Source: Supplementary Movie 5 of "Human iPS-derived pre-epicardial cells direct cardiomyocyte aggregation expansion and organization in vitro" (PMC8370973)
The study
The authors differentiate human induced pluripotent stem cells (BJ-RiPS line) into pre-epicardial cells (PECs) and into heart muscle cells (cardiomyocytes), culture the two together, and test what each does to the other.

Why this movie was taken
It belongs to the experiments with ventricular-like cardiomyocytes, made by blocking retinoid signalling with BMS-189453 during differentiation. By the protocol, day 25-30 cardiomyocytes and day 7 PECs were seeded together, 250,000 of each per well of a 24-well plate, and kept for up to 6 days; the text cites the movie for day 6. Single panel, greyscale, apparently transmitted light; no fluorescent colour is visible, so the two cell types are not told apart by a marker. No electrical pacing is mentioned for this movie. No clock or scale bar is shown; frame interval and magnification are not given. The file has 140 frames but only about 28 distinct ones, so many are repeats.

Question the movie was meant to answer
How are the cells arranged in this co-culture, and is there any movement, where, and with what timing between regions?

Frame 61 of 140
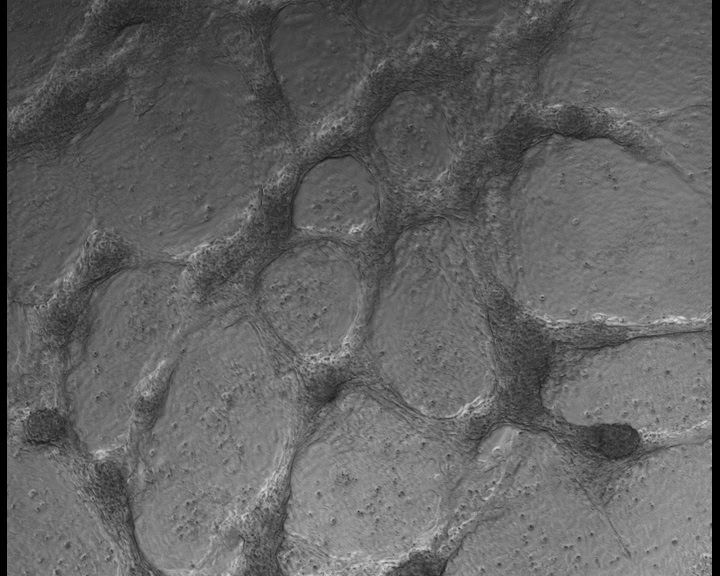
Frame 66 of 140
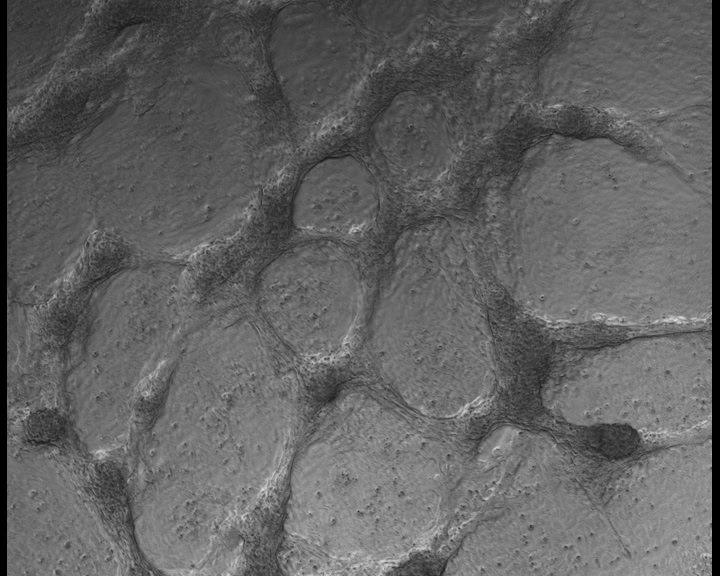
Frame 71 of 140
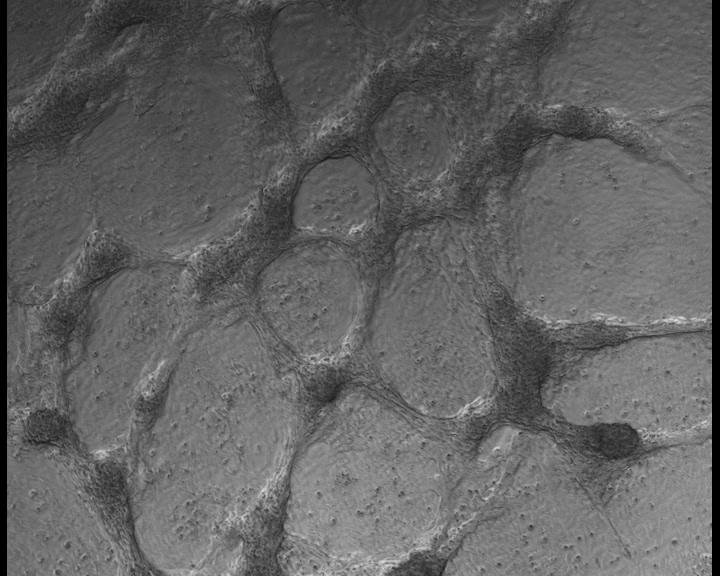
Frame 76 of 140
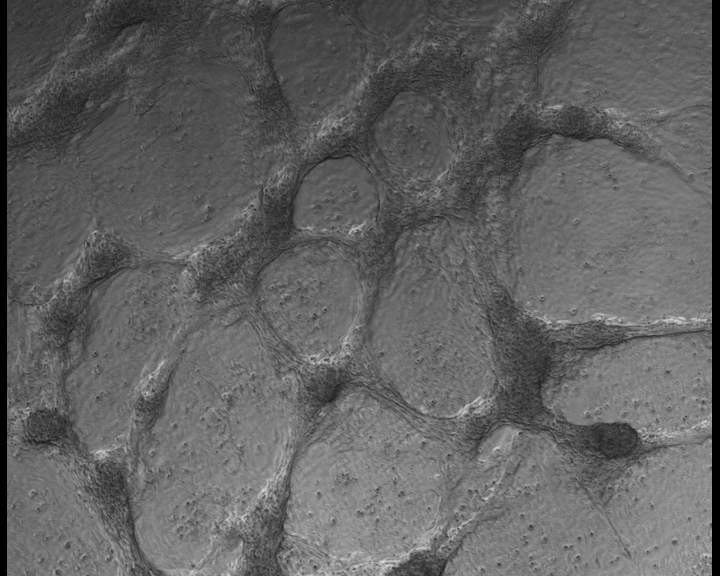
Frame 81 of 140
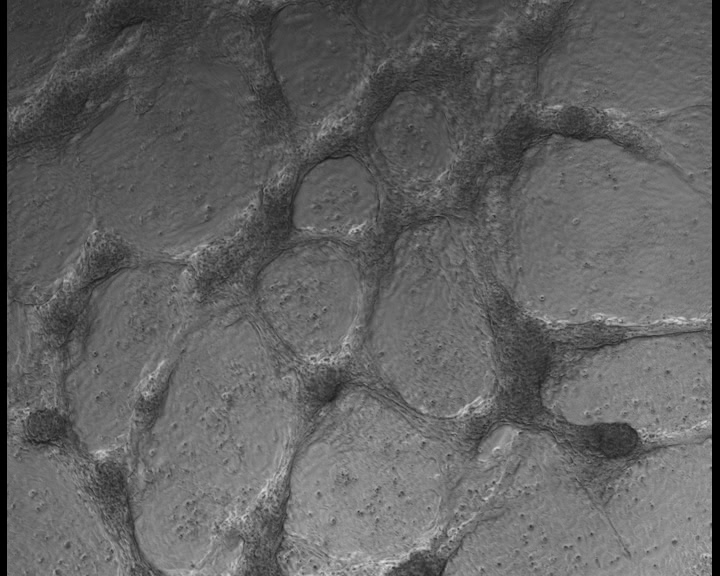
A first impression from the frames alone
The whole branching network beats as one unit, not as separate beating islands. Frames: cords, nodes and knobs throughout the field take part in one contraction that begins within a single image interval and ends with recoil along the same paths. No region twitches alone before or after. Knowledge: separate clusters of cardiomyocytes usually keep independent rhythms unless electrically joined. Inference: the cords made in this co-culture are probably one electrically and mechanically joined tissue. If the pre-epicardial cells promote this gathering into continuous cords, coordinated beating could be a functional result of their presence. The movie has no matched cardiomyocyte-only control, and one beat cannot prove coupling.

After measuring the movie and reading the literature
A muscle-cell network beats together, with slight delays
Lab-grown human heart muscle cells mixed with early epicardial cells form a branching web whose parts shorten in the same single beat, the lower left slightly ahead of the top, and the paper already describes such webs as a connected beating tissue.

What cannot be tested comes first: this is one beat in one field, without a clock, so repeated synchrony, electrical coupling and speed are out of reach.

The cells lie in a web of cords, nodes and dark knobs around flat gaps. Of 140 frames, 28 are distinct. Displacement sits at noise to frame 66, rises at 71, peaks at 76-81 and decays from 86, with no shift of the field. At frame 66, 0 of 232 moving blocks are above noise; at 71, 225 are. The first reader's main observation holds.

Two points sharpen it. First, shortening is widespread: 27 separate patches shrink along cords and nodes, against 0 in each of five baseline pairs, and 25 of 27 are already shrinking at frame 71. This makes dragging by one cluster unlikely, though thin strands may be passive. Second, the web is not simultaneous. The lower-left cord is at 0.91 of its peak at frame 71 when the top-left is at 0.24; the order reverses in relaxation. Late blocks number 56 of 69 in the top quarter, and early blocks 27 of 53 in the bottom quarter; 73 of 232 cannot be assigned. Lags span roughly 0.7 image interval. Against a simple wave, a plane explains only half of the lag variance, and left-right order is missing at the top. Row-by-row camera readout could supply some of the vertical lag, but not the coherent within-row part. Contraction order also need not follow electrical order.

The interpretation divides. A joined tissue is probable but unproven. That pre-epicardial cells are needed for coordination is not supported: Movie 4, captioned without them, has 99.1% of motion variance in one component. Movies 2 and 3 are coherent but paced, and Movie 1 has low coherence and stays unresolved.

The source paper already states the finding: a connected beating syncytium, synchronized with and without distant stimulation, plotted in Fig. 4d. Fig. 6c shows ventricular cords with PECs against a control sheet. Supplementary Fig. 5d plots a 0.08 s calcium delay in a 3D aggregate, and 5e finds no calcium transient in PECs alone. Net-shaped beating cardiomyocytes and faster conduction with epicardial-derived cells are reported elsewhere.

What I did not find in print is only the regional lag in this one beat, which is expected of connected heart muscle. High-speed calcium imaging of many beats, in webs and matched cardiomyocyte-only wells, before and after cutting cords, would decide.

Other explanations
1. Independent islands coinciding by chance: for, one beat only; against, 225 of 232 blocks begin in one interval and 0 before, lags ordered. About 5%.
2. Passive dragging by one or two active clusters: for, cords are mechanically continuous, and weak movement in thin strands may well be passive; areal strain cannot by itself prove active force. Against, 27 separate shrinking patches (0 in baseline pairs) and opposite phase in different regions. About 5-10% as the main cause.
3. Undeclared pacing: none stated for this movie, used in Movies 2 and 3; a uniform field pulse should not by itself give an ordered lag. About 5%.
4. Row-by-row camera readout making the vertical lag: for, y alone explains 40% of lag variance, about 0.56 interval top to bottom, in the direction of top-down readout. Against, within-row residual is 47% of variance and spatially coherent (index 0.45, shuffled maximum 0.19), and left-early/right-late order holds in the lowest quarter (rho 0.84) where readout predicts none. No independent readout test was possible. About 25% that it supplies most of the vertical component; it cannot supply the horizontal one.
5. Local differences in contraction delay with no spread: compatible with the patchy half of the lag. About 15%.
6. Stage drift, focus change, repeated frames: rejected.

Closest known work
NEAREST: PMC8370973 (source, opened). Same: connected, synchronously beating co-culture network; delay between areas in 3D aggregates (Supp. Fig. 5d). Left as new: only the regional lag in one beat of Movie 5.
PMC5940117 (opened, passages): net-shaped hPSC-cardiomyocytes analysed by motion, with larger, faster motion than sheets and raised gap-junction proteins; a differentiation product rather than a PEC mix. Passages read give no regional lag.
PMC7511828 (opened, passages): motion vectors plus electrodes on hiPSC-CM sheets; spontaneous excitation crosses the sheet and forms 'synchronous movement', contraction order need not follow electrical order. Same kind of measurement; sheet, not web.
PMC12365841 (opened, passages): epicardial cells with hiPSC-CMs; faster conduction in CM + EPC->DC engineered tissue; 3D, point-stimulated.
PMC3123623 (opened, passages): fibroblasts link two cardiomyocyte networks, slow propagation, and synchrony is sometimes lost; on-chip, not PECs.
PMC4632504 (opened, no keyword match): not used.

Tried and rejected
Interlace check: line combing unchanged during the beat. First analysis of Movies 1 and 4 gave no output, rerun. Movie 1: motion dominated by one bright mass at upper right, two components 52% and 28%, |r| 0.49; low frame rate and weak movement leave it undecided, but it does not support synchrony. Movies 2 and 3 (paced): coherent in CM-only (0.95) and co-culture (0.98), uninformative on coupling. Movie 4 row-lag: no vertical trend (rho -0.05), weak test. Amplitude as cause of lag: rejected (rho 0.11). Shrinking patches as noise: rejected, 0 in 5 baseline pairs. Movie 6 not opened (limit of 5).

